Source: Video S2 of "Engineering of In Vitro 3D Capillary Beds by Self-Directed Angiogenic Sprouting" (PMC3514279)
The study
The authors seed human microvascular endothelial cells (hMVECs) beside a collagen I gel packed with alginate beads (about 150 µm across, 40% of the gel volume) in a PDMS microfluidic device. The gel is 240 µm high, lies between two medium channels and is held by square micropillars (250 µm wide). They study how the cells grow into the gel.

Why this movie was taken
It is a functional test using fluorescent 1 µm particles, not to be confused with the much larger alginate beads. Time-lapse fluorescence microscopy, 10×, one image every 500 ms; playback 6 frames/s. After filming, the same device was fixed and stained, and the stain was merged with the time-lapse: green is VE-cadherin (endothelial cell membranes), blue is DAPI (nuclei). The green and blue are therefore not live signals. Single panel, no printed clock; scale bar 100 µm. The paper does not state the particles' display colour (probably the white spots), the source of the grey background, the culture day or the pressure used for this movie.

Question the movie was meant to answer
What do the 1 µm particles do in the gel region over time, and where are they relative to the stained cells?

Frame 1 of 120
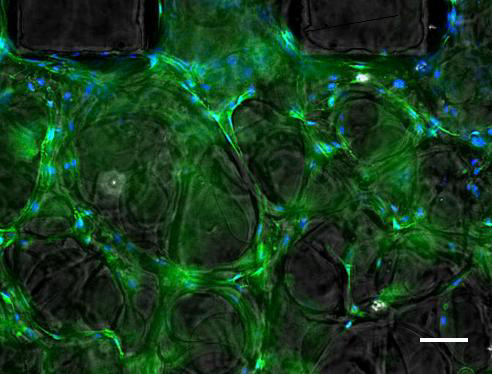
Human microvascular endothelial cells have invaded the collagen from the medium channel, beyond the two pillars, and now form a branching network around the alginate beads. VE-cadherin, the adhesion protein joining endothelial cells at their junctions, traces strands that curve around the rounded bead outlines and meet where beads abut, with DAPI-stained nuclei strung along them. This fits cells following the collagen between beads: collagen offers integrin-binding sites and can be cleaved by cell proteases, whereas plain alginate offers neither. Hazy VE-cadherin across some beads probably comes from cells above or below the focal plane in this thick gel.

VE-cadherin shows that the cells are connected, but not that the strands are hollow. The particles test this: pressure-driven flow should carry them along open, continuous lumens, while solid cords, dead ends or dense collagen should stop or trap them. Because the stain was added afterwards, it is a fixed map that cannot show cells responding.

At the start, a few bright spots, probably particles, lie in compact clusters beside a pillar and next to a strand deeper in the gel; another spot with a halo overlies a bead region. The clusters may be trapped aggregates, but one frame shows neither flow nor whether any particle is inside a vessel.

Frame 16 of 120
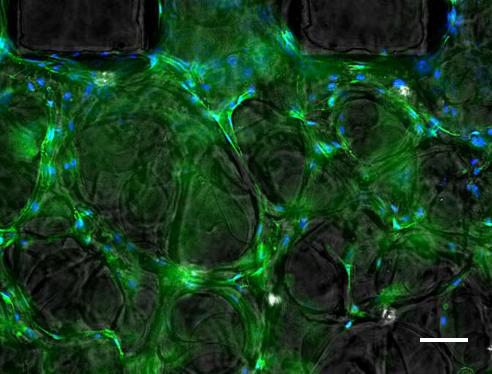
The network is carrying fluid: particle clusters stream from the pillar side deeper into the gel, so open routes connect the medium channel with the interior. In about 7.5 s one cluster leaves the pillar, rounds a bead along its VE-cadherin-lined rim, passes between beads and reaches a strand roughly 550 µm along its path. It speeds up from tens of µm/s to well over 100 µm/s beyond that bead, where it streaks, probably because the passage narrows. Its brief defocus into a ring suggests that the route also bends in depth.

Collagen pores are usually too small to pass such clusters this fast, so the channels are probably lumens, though VE-cadherin is faint along part of the path and unlined gaps beside beads remain possible. The haloed cluster moves more slowly along its bead, and the deepest one only creeps, suggesting branches with unequal resistance. Directed motion corrects my guess that these clusters were trapped. More clusters appear below both pillars.

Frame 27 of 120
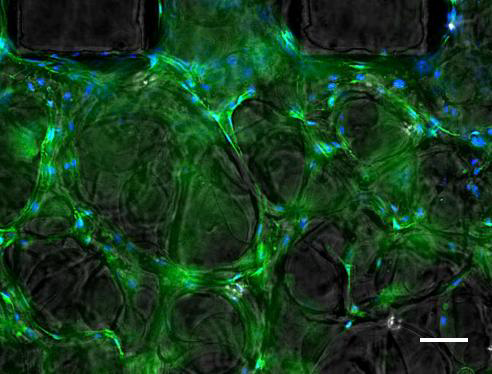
The network is distributing flow among several branches at once, at very different speeds. In the strand beneath the large central bead, the haloed cluster reaches a fork in about 5.5 s, slowing from roughly 40 to about 15 µm/s, then turns into the VE-cadherin-rich strand curving around the next bead. Following this bend strengthens the case for a lumen, although a projected overlay cannot prove that the cells enclose it. The slowdown could come from flow dividing at the fork, a wider channel or drag against the wall.

Clusters below each pillar also follow bead rims at about 15 µm/s. The fast one covers about 95 µm in one second and disappears, probably leaving the field through a low-resistance route where VE-cadherin is faint. The deepest cluster still creeps at about 3 µm/s. Late in the interval, another enters beside the right pillar, so the channel keeps feeding the gel.

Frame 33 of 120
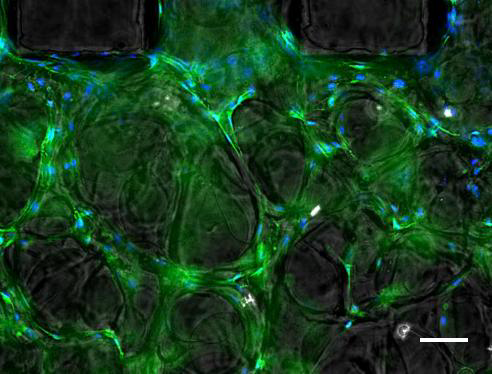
Flow through the network repeats the earlier pattern: a second cluster takes the same fast route, although it came around the opposite side of the bead below the right pillar. The first had followed that bead's nucleus-lined rim, so the passages on its two sides probably rejoin beneath it. At the bead's side the second sharpens into focus, then accelerates from about 15 to 150 µm/s, crosses between beads and streaks at about 175 µm/s into the junction beside the central bead. Acceleration at the same place argues for a fixed narrowing, or a jump into a faster stream, rather than a pressure pulse, since the cluster beside the right pillar holds a nearly constant 60 µm/s.

Elsewhere, flow stays slow. The cluster past the fork follows the VE-cadherin-rich curve at about 11 µm/s. The deepest one picks up to about 9 µm/s while defocusing, probably changing depth, so its branch is slow but not blocked. Another small cluster leaves the bead's stained rim and drifts across the bead outline at about 17 µm/s, probably passing above or below the bead; whether cells line that path is unclear.

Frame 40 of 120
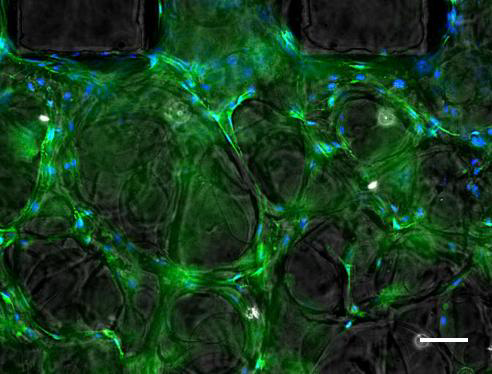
The network's main routes are carrying flow through the gel and on past this field. The fast cluster passes the junction beside the central bead, slows from about 165 to 100 µm/s, turns down the gap between two beads and leaves the field. It never enters the neighbouring VE-cadherin-rich curve, where the other cluster moves at only about 8 µm/s, roughly 60 µm away. Adjacent paths therefore differ more than tenfold in speed, probably through lumen width or downstream connection. Faint VE-cadherin along the fast gap leaves its lining uncertain.

The cluster by the right pillar did not keep its steady speed: it slows to about 30 µm/s and blurs as it turns along the bead's stained rim, then accelerates to about 160 µm/s on the passage used earlier. Acceleration there while the first cluster slows further supports fixed channel geometry over a pressure pulse. Below the left pillar, another cluster arrives at about 90–95 µm/s, approaching a VE-cadherin-rich strand, so a separate inlet is also open. The cluster already under that pillar drifts inward at only about 11 µm/s and blurs.

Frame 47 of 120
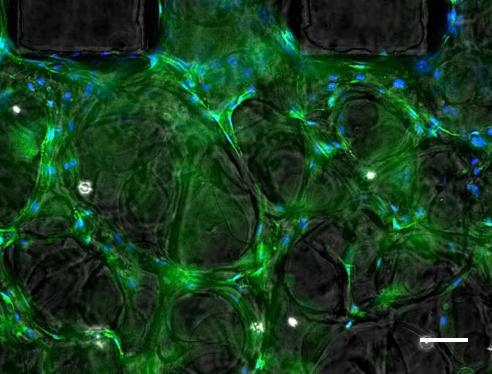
Flow through the network is steady enough that successive clusters repeat the same behaviour at the same places. The third cluster on the fast route peaks near 150 µm/s beside the central bead, then turns down the same gap at about 90 µm/s, again bypassing the VE-cadherin-rich curve, where the slow cluster still moves at about 9 µm/s. A fourth leaves the bead below the right pillar, sharpening as it accelerates from about 18 to 65–85 µm/s. Such repetition points to stable channel geometry and a roughly constant driving pressure.

The left inlet now gives a clearer link to the endothelium: its cluster enters the VE-cadherin-rich strand, reaches about 115 µm/s alongside the stained junctions, then slows to roughly 35 µm/s and defocuses into a ring at the edge of the large bead, whose outlines show several overlapping beads. This strand is probably hollow, although the cluster could pass above or below it. Another follows through that inlet at about 90 µm/s.

Not every passage carries clusters onward. The deepest one slows from about 4 µm/s to a stop roughly 125 µm from where it began, where VE-cadherin is absent, so it is probably lodged or in a dead end.

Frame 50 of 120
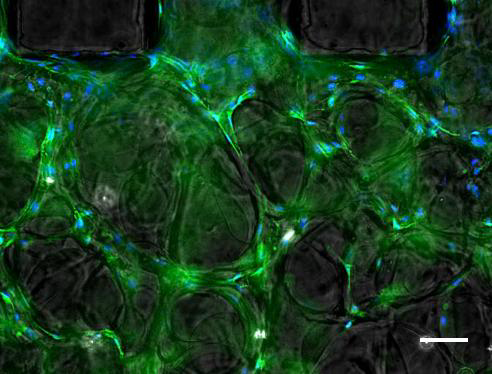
The left part of the network also shows repeatable flow. The second cluster from that inlet speeds up from about 105 to 140 µm/s along the outer margin of the VE-cadherin-rich strand, then slows to roughly 95 µm/s as it moves onto the strand, much as its predecessor did. This supports a fixed open channel there, but the fastest stretch lies beside the brightest junctions, so it is less certain than I implied that this flow runs inside the strand.

The predecessor slows from about 40 to 26 µm/s while its ring widens and it drifts over the outline of the large bead group, about 375 µm across where single beads are about 150. Its path probably climbs or descends around one of these stacked beads, out of the focal plane, where the hazy VE-cadherin cannot show whether cells line it.

On the fast route, the fourth cluster again peaks near 170 µm/s before the central junction while the third exits at about 80 µm/s. The cluster in the VE-cadherin-rich curve still creeps at about 10 µm/s. Deeper in the gel beyond the left strand, a blurred cluster moves at about 10 µm/s over another VE-cadherin- and nucleus-lined strand, a further slow branch; the stopped cluster stays put.

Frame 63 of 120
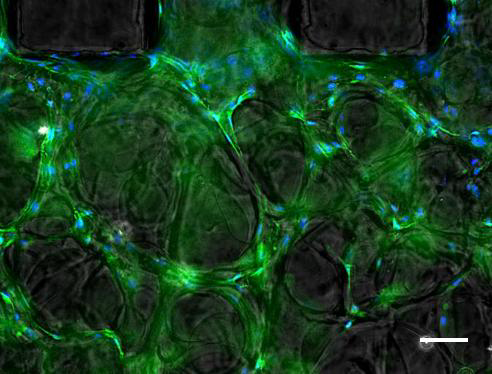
The left inlet now proves to be connected to the strand beneath the central bead. The first cluster, which had drifted over the large bead group, condenses from a faint ring to a small spot as it joins the VE-cadherin- and nucleus-lined strand along the group's lower margin. It follows this at about 35 µm/s toward the bright junction before the fork, where I lose it. The second slows from about 95 to 25–35 µm/s at the same place, opens into the same ring and takes the same path, supporting a fixed channel that bends in depth. A third enters at about 90 µm/s.

The fourth cluster on the fast route leaves through the gap at about 110 µm/s. The cluster in the VE-cadherin-rich curve speeds up to about 20–30 µm/s before leaving, and the one on the stained strand deep beyond the left inlet sharpens and leaves at about 15–25, so both slow branches are open to the field's edge. By contrast, the deepest cluster stays fixed where it stopped, so flow has not freed it. The cluster that came in under the left pillar spreads and fades over the upper part of the bead group, probably moving far out of focus. No cluster then appears on the fast route, probably because particle supply is intermittent, since flow continues on the left.

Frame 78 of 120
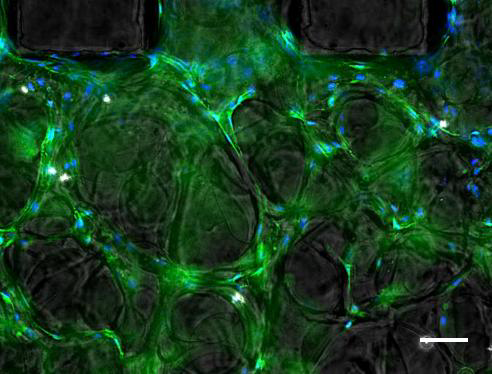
The network now visibly splits traffic from one inlet among different branches. The first left-inlet cluster reappears at the bright VE-cadherin junction under the large bead, then creeps at about 15–20 µm/s into the VE-cadherin-rich curve used earlier, so the left inlet also feeds that slow branch. The second did not follow it as I implied: it turns off before the junction, sharpens from a ring while accelerating from about 25 to 60 µm/s, and leaves between beads where VE-cadherin is fainter.

Upstream, the third cluster slows to about 10 µm/s at the left strand, recovers, then slows again as a fourth converges with it near the strand's base. The fourth had entered at about 95 µm/s, so local wall drag or competing streams are likelier than lost pressure. A fifth instead crosses toward the large bead's upper margin, revealing another path. A cluster beside the right pillar shows particle supply resuming there.

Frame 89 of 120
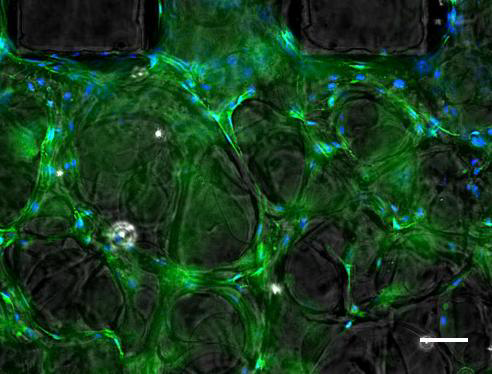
The network's left inlet feeds at least three paths. A newcomer reaches the left strand at about 100 µm/s, then turns away along the fifth cluster's course, but ends up under the left pillar, slowing to 25–40 µm/s and defocusing. The fifth instead slows from about 40 to 15–20 µm/s as it curves along the edge of one bead within the large overlapping group. It stays in focus, so it probably runs in the space between stacked beads, although no clear junctions mark a lining. Of the two converged clusters, one resumes the known path, opening into the same ring at about 40 µm/s; its neighbour creeps at about 3 µm/s, probably held by wall drag or weak adhesion rather than low pressure.

The VE-cadherin-rich curve is not fixedly slow, as I implied: its cluster accelerates from 15–20 to 60–80 µm/s and leaves the field. Cluster size or position in the stream may therefore matter as much as branch resistance. Meanwhile, the right-pillar cluster repeats the fast route, peaking near 145 µm/s and entering the gap at about 100, so overall drive looks steady.

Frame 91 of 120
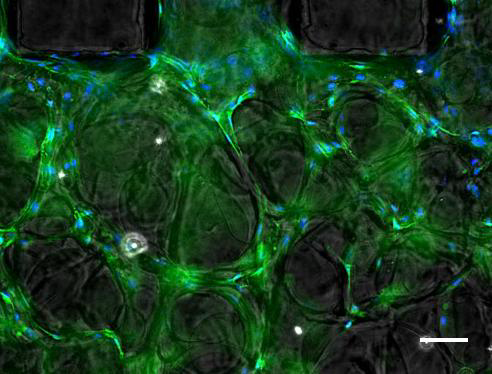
The network's inlets keep refilling: beside the right pillar a cluster shoots forward as a streak, probably at about 150 µm/s, then slows to roughly 90 µm/s as it turns beneath the pillar toward the fast route. A second appears to move into the place it left, so this entrance probably delivers particles in file. The fast route's leading cluster keeps moving down its gap at a nearly constant 100 µm/s.

The cluster under the left pillar does not stall: still defocused, it moves at about 45 µm/s along the large bead's upper margin, so this out-of-focus path is open. The fifth continues over the bead outline at only about 15 µm/s.

Along the lower margin, the ringed cluster holds about 33 µm/s and starts to tighten as it nears the nucleus-lined strand, repeating its predecessors' change in depth. The creeping cluster in the left strand edges forward at about 5 µm/s, suggesting drag or intermittent wall contact rather than firm trapping.

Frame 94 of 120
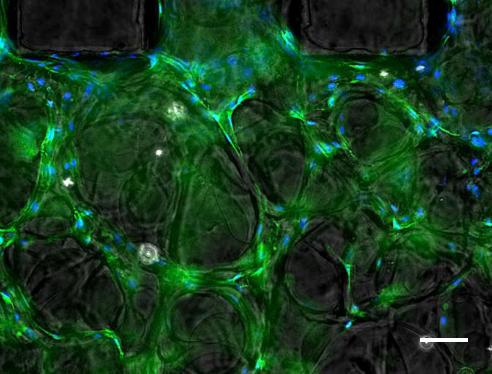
The network keeps flowing along its earlier routes, but speed now changes in opposite directions in neighbouring branches, which argues for local control rather than a pressure shift. In the left strand, the creeping cluster frees itself, picking up from about 5 to 16 µm/s over 1.5 s with no visible bump from a neighbour; this favours wall drag or weak contact over firm adhesion. Meanwhile, the ringed cluster slows from about 28 to 16 µm/s and its ring tightens as it reaches the nucleus-lined strand.

At the right inlet, the second cluster repeats its leader's motion, reaching about 125 µm/s beside the pillar and slowing to 50 as it turns beneath. However, it passes through the poorly stained gap between pillar and VE-cadherin-rich cells, so this inlet may be partly an unlined PDMS–gel gap.

The fast-route cluster exits at about 100 µm/s. Above the large bead, the defocused cluster slows from about 50 to 35 µm/s within hazy VE-cadherin, while the fifth still drifts at about 17.

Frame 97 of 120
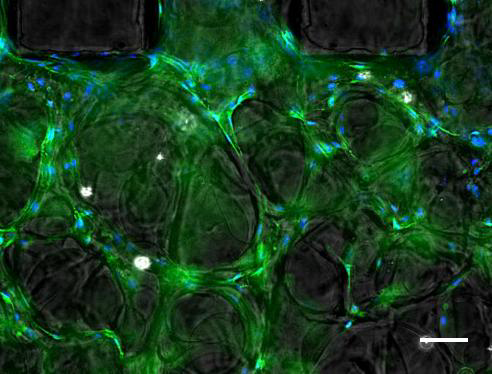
The network is splitting clusters that arrive by the same inlet, so each pillar opens onto several connected paths. At the right inlet, the second cluster no longer repeats its leader, correcting my last note: it turns inward at about 50-60 µm/s and slows to 35 beside the VE-cadherin-rich rim on the other side of the bead. The leader continues beneath the pillar, slowing from about 36 to 19 µm/s.

Along the large bead group's lower margin, the ringed cluster contracts into a compact spot while almost halting at about 6 µm/s, then turns off before the bright junction at nearly 40. It turns about 25 µm nearer the junction than the second left-inlet cluster did, so whether it joins the same side path is open. It was probably moving mainly in depth, so its earlier slowing need not mean weaker flow.

The freed left-strand cluster holds about 29 µm/s, leaving the stained strand for the bead edge. At the bead group, the fifth slows to about 4 µm/s, perhaps from drag, while the defocused cluster fades at about 20, probably moving further from focus.

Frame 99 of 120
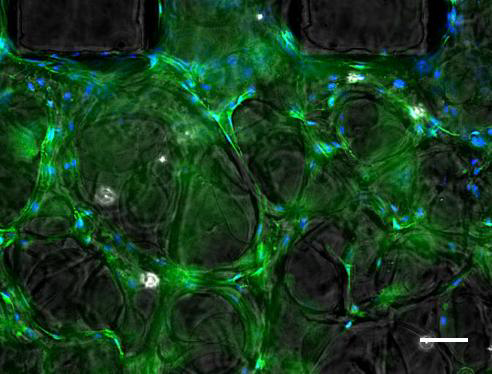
The network's bending in depth now shows again on the left: the freed left-strand cluster crosses onto the large bead group's outline at about 45 µm/s and opens from a compact spot into the same ring as its predecessors. Its return to their speed and path confirms that this channel stayed open during the creep, so the delay was local, probably drag or brief wall contact.

Farther along, the earlier cluster continues at 40–45 µm/s but takes its own lane: it heads for the junction side of a small bead, about 30 µm from the second left-inlet cluster's path past the nuclei on the other side. It opens into a ring where that one sharpened, so the two lanes probably also differ in depth.

At the right inlet, the second cluster speeds up from about 30 to 43 µm/s along the VE-cadherin-rich rim, while the leader stays near 20, supporting unequal branches. Another cluster enters between the pillars at about 40 µm/s, within hazy VE-cadherin. At the bead group, the fifth recovers only to about 9 µm/s, so it is slowed but not trapped.

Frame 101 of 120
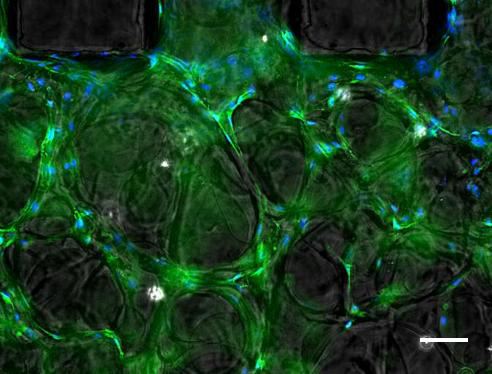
The network reverses the relative speeds of the two right-inlet clusters, so my reading of unequal branches from their speeds was premature. The leader accelerates from about 20 to 35, then roughly 50 µm/s, as it turns down the bead's VE-cadherin- and nucleus-lined rim, while the second cluster, on the other side of the bead, peaks near 55 and drops to about 30 among the brighter junctions. Earlier clusters also sped up where the leader does, which favours local channel shape over a pressure change.

Below the large bead group, the cluster in the side lane slows to about 30 µm/s and tightens from a ring to a compact spot along the small bead's junction-side margin, at the edge of the VE-cadherin-stained strand. The second left-inlet cluster had passed the bead's other side, so fluid probably flows around this small bead too. The next cluster spreads and fades at a steady 40 µm/s, so the channel still bends in depth.

Between the pillars, the newcomer keeps advancing at 45–50 µm/s. The fifth still drifts at about 11 µm/s along its bead edge.

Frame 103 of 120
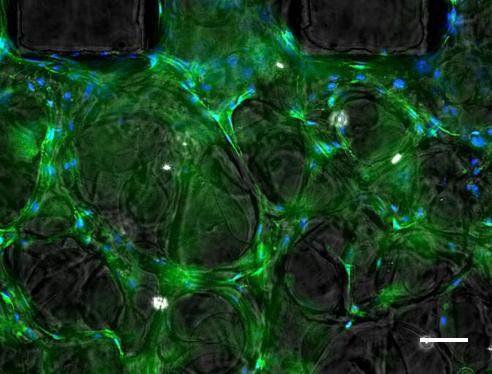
The network again switches which side of the right bead carries its cluster faster. The second right-inlet cluster recovers from its slowdown among the bright junctions: it moves at about 45 µm/s, then roughly 110 as it turns inward along a VE-cadherin-stained band beneath the bead, tightening into a short streak. Its earlier drop was therefore local, and this side also has a fast passage, probably a narrowing or faster stream.

Meanwhile, the leader slows from about 65 to 40 µm/s and opens into a ring beside the nucleus-lined rim. An earlier cluster also slowed and blurred along this bead's rim before accelerating, so the leader is probably changing depth rather than losing drive.

The newcomer between the pillars picks up to about 70 µm/s and bends toward this bead. Below the large bead group, the cluster in the side lane slows to about 20 µm/s though still focused, so depth alone does not explain its slowing. The second left-inlet cluster reached about 60 µm/s on the small bead's other side, roughly 40 µm away, so the two lanes may differ in resistance; wall drag or cluster size could also contribute.

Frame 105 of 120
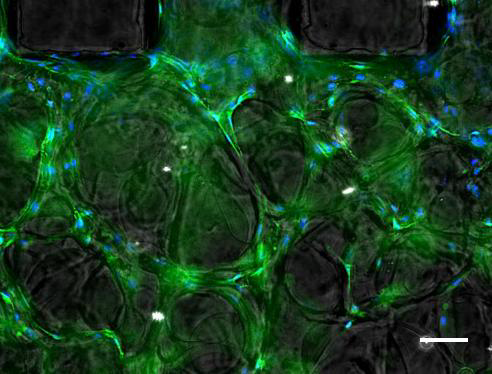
The network's two routes around the right bead probably rejoin below it, as the first two fast-route clusters, arriving from opposite sides, had suggested. The second right-inlet cluster holds about 115–125 µm/s along the VE-cadherin-stained band, crosses between beads where junctions are fainter, and heads onto the earlier fast route. It has overtaken its leader, which moves at about 32 µm/s down the nucleus-lined rim while its ring fades, so probably further out of focus. A loop like this would give fluid parallel paths around one bead.

Between the pillars, the newcomer swings toward the right pillar at about 75 µm/s, then turns back toward the gel at about 50, suggesting a sharp bend. Another cluster appears beside the right pillar, so supply continues.

Below the large bead group, the cluster in the side lane recovers to about 25–30 µm/s as it enters the stained strand between the lower beads, making its slowing transient. The faint ring upstream condenses into a small spot at the nucleus-lined strand, as its predecessors did. The fifth only creeps at about 5 µm/s.

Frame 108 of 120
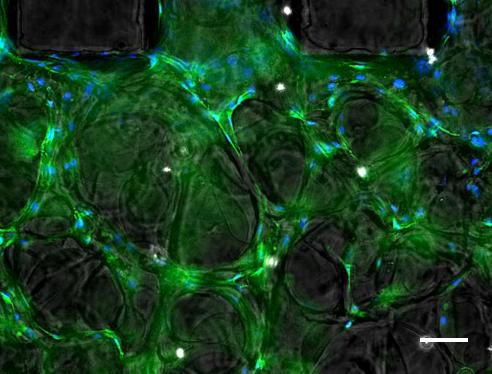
The network's two paths around the right bead now converge, strengthening the case for a loop. The leader leaves the nucleus-lined rim and tightens from a ring into a compact spot, accelerating from about 30 to 90 µm/s toward the VE-cadherin-stained band its follower used. That follower peaks near 170 µm/s between the beads, then slows to about 130 and blurs as it enters the gap beside the central bead, matching earlier traffic.

Below the large bead, the detouring cluster recovers from about 43 to nearly 80 µm/s, so that branch is not persistently slow and, like its predecessor's, quickens toward its exit. Upstream, the next cluster slows to about 26 µm/s along the nucleus-lined strand.

Drag or diverging streams probably slow the newcomer between the pillars to about 12 µm/s, while another enters behind it and the cluster beside the right pillar reaches about 100. The fifth cluster now barely moves, perhaps in transient contact with a wall or matrix.

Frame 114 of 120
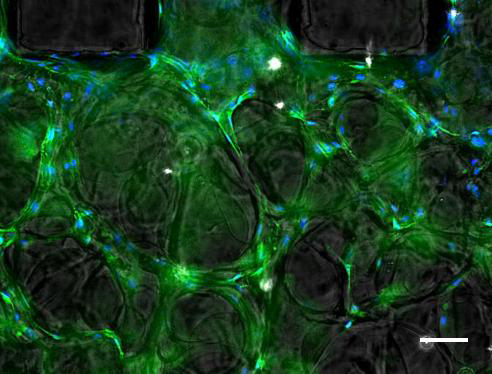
The network now confirms the loop: the leader peaks near 140 µm/s in the crossing its follower used, then drops to about 90 as it turns into the gap beside the central bead. The follower had just left by this gap at a steady 105. Both ways around the right bead therefore rejoin, though VE-cadherin in the shared stretch stays faint.

At the entrances, the right-pillar cluster slows from about 70 to 18 µm/s under the pillar, as its leader did, hugging the PDMS face, so this may be an unlined gap. Between the pillars, the newcomer recovers from 5 to 20 µm/s toward the bead rim. The next swings in at about 95 µm/s beside the right pillar, but turns back sooner and runs sideways at about 30 within hazy VE-cadherin, so the two diverge.

Below the large bead group, the next left-inlet cluster slows, then seems to merge with the bright VE-cadherin junction, probably skipping the side lanes. The fifth is nearly still where bead outlines meet, and a widening ring nearby, the cluster from the left pillar, drifts at only about 3 µm/s. An earlier cluster on that course also slowed and faded out. Repeated slowing suggests a poorly perfused pocket between stacked beads, although individual wall contact remains possible.

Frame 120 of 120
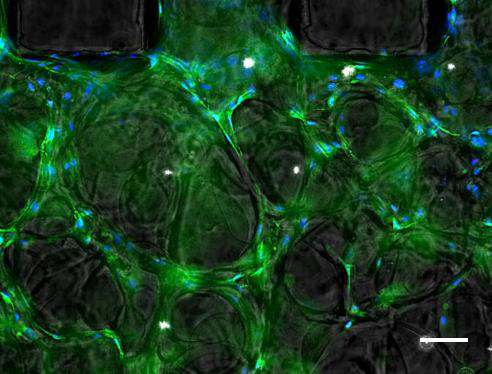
The network ends still perfused, and the bright VE-cadherin junction under the large bead group opens onto another route. The merged cluster reappears there and bypasses the slow curve: it runs down the stained strand between the lower beads, rising from about 15 to nearly 60 µm/s and then falling to 37. It ends where the earlier side-lane cluster also passed, so the lanes around the small bead and through the junction appear to share one outlet. This strand is probably hollow too.

Between the pillars, the leading newcomer accelerates from about 25 to 75–80 µm/s just inside a bead's outline, so probably above or below the bead. The next keeps moving sideways at about 18, so this entrance also splits its traffic. The fast-route cluster exits at about 90–105. The right-inlet cluster leaves the pillar face for stained cells at about 16, while another peaks near 60 beside the pillar and slows.

The fifth is almost stationary and the nearby ring, now faint, still drifts at about 3 µm/s, consistent with poor perfusion or local trapping. The deepest cluster has not moved since it stopped in the first half of the movie. Overall, connected flow is clear; a continuous endothelial lining is not.

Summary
Human microvascular endothelial cells have grown between the alginate beads as a branching network, probably following the collagen, which cells can bind and cleave. VE-cadherin junctions and nuclei, stained afterwards, map these strands but cannot show them responding. Flow, presumably pressure-driven, carries particle clusters through connected passages for the whole 59.5 s. By 7.5 s one cluster has travelled about 550 µm inward from a pillar. Seven clusters in turn use the same fast route, peaking at about 140–175 µm/s and crossing its main stretch in 0.8–1.05 s each time, which points to stable channel geometry and steady drive. Clusters reach this route around both sides of one bead as early as 16 s, and a pair shows the same loop at 48–56.5 s. The left inlet feeds several paths by 38.5–44 s, including separate lanes on either side of a small bead. Rings that repeatedly open and tighten suggest channels bending in depth. Not all clusters get through: the deepest creeps about 125 µm, stops by about 22 s and never moves again, and another slows from 15 µm/s at 45 s to nearly still where bead outlines meet.

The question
Partly answered. The particles move through the gel, branch, change speed and often leave the field, so the gel contains open, connected passages (frames 16–47, 108–120), while a few slow, stop or fade inside it. Many follow VE-cadherin-lined bead rims and strands: the curved strand (frames 27–89), the lower margin of the large bead group (63–101) and the strand between the lower beads (105–120). This suggests hollow endothelial tubes. However, the fast route has faint VE-cadherin, some clusters cross bead outlines, others hug the pillar face, and the stopped one lies where VE-cadherin is absent. A separate confocal stack from this study shows endothelium as thin layers curving over bead surfaces at many depths, which fits rim-following paths that bend out of focus. A projected overlay made after fixation still cannot separate inside from above, below or beside the cells, so particles within continuous endothelial lumens are plausible but unproven.

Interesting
1. The moving bodies often look roughly 15–25 µm across and granular, far larger than 1 µm. They could be aggregates, or detached cells carrying particles; defocus enlarges some. I am fairly sure the granular ones are not single particles, but unsure what they are. Live nuclear and membrane dyes, with sonicated or passivated particles, would tell.

2. The fastest flow repeatedly uses a poorly stained gap (frames 33–40, 114). Bead–gel gaps may bypass the endothelium, or cells there may have weak junctions or lie out of focus. The pattern is clear; the cause is uncertain. Confocal stacks with CD31 and collagen imaging, plus cell-free gels under the same pressure, would separate these.

3. Clusters slow locally while neighbours keep moving. One stays stopped from about 22 s, and over the large group of overlapping beads three clusters slow, stall or fade (frames 40–56, 89–120). Wall drag, dead ends, a poorly perfused pocket or endothelial adhesion could do this. Local control is likely; adhesion is only a guess, and least likely for the cluster stopped away from stained cells. Compare inert, passivated and ICAM-1-targeted particles at several pressures.

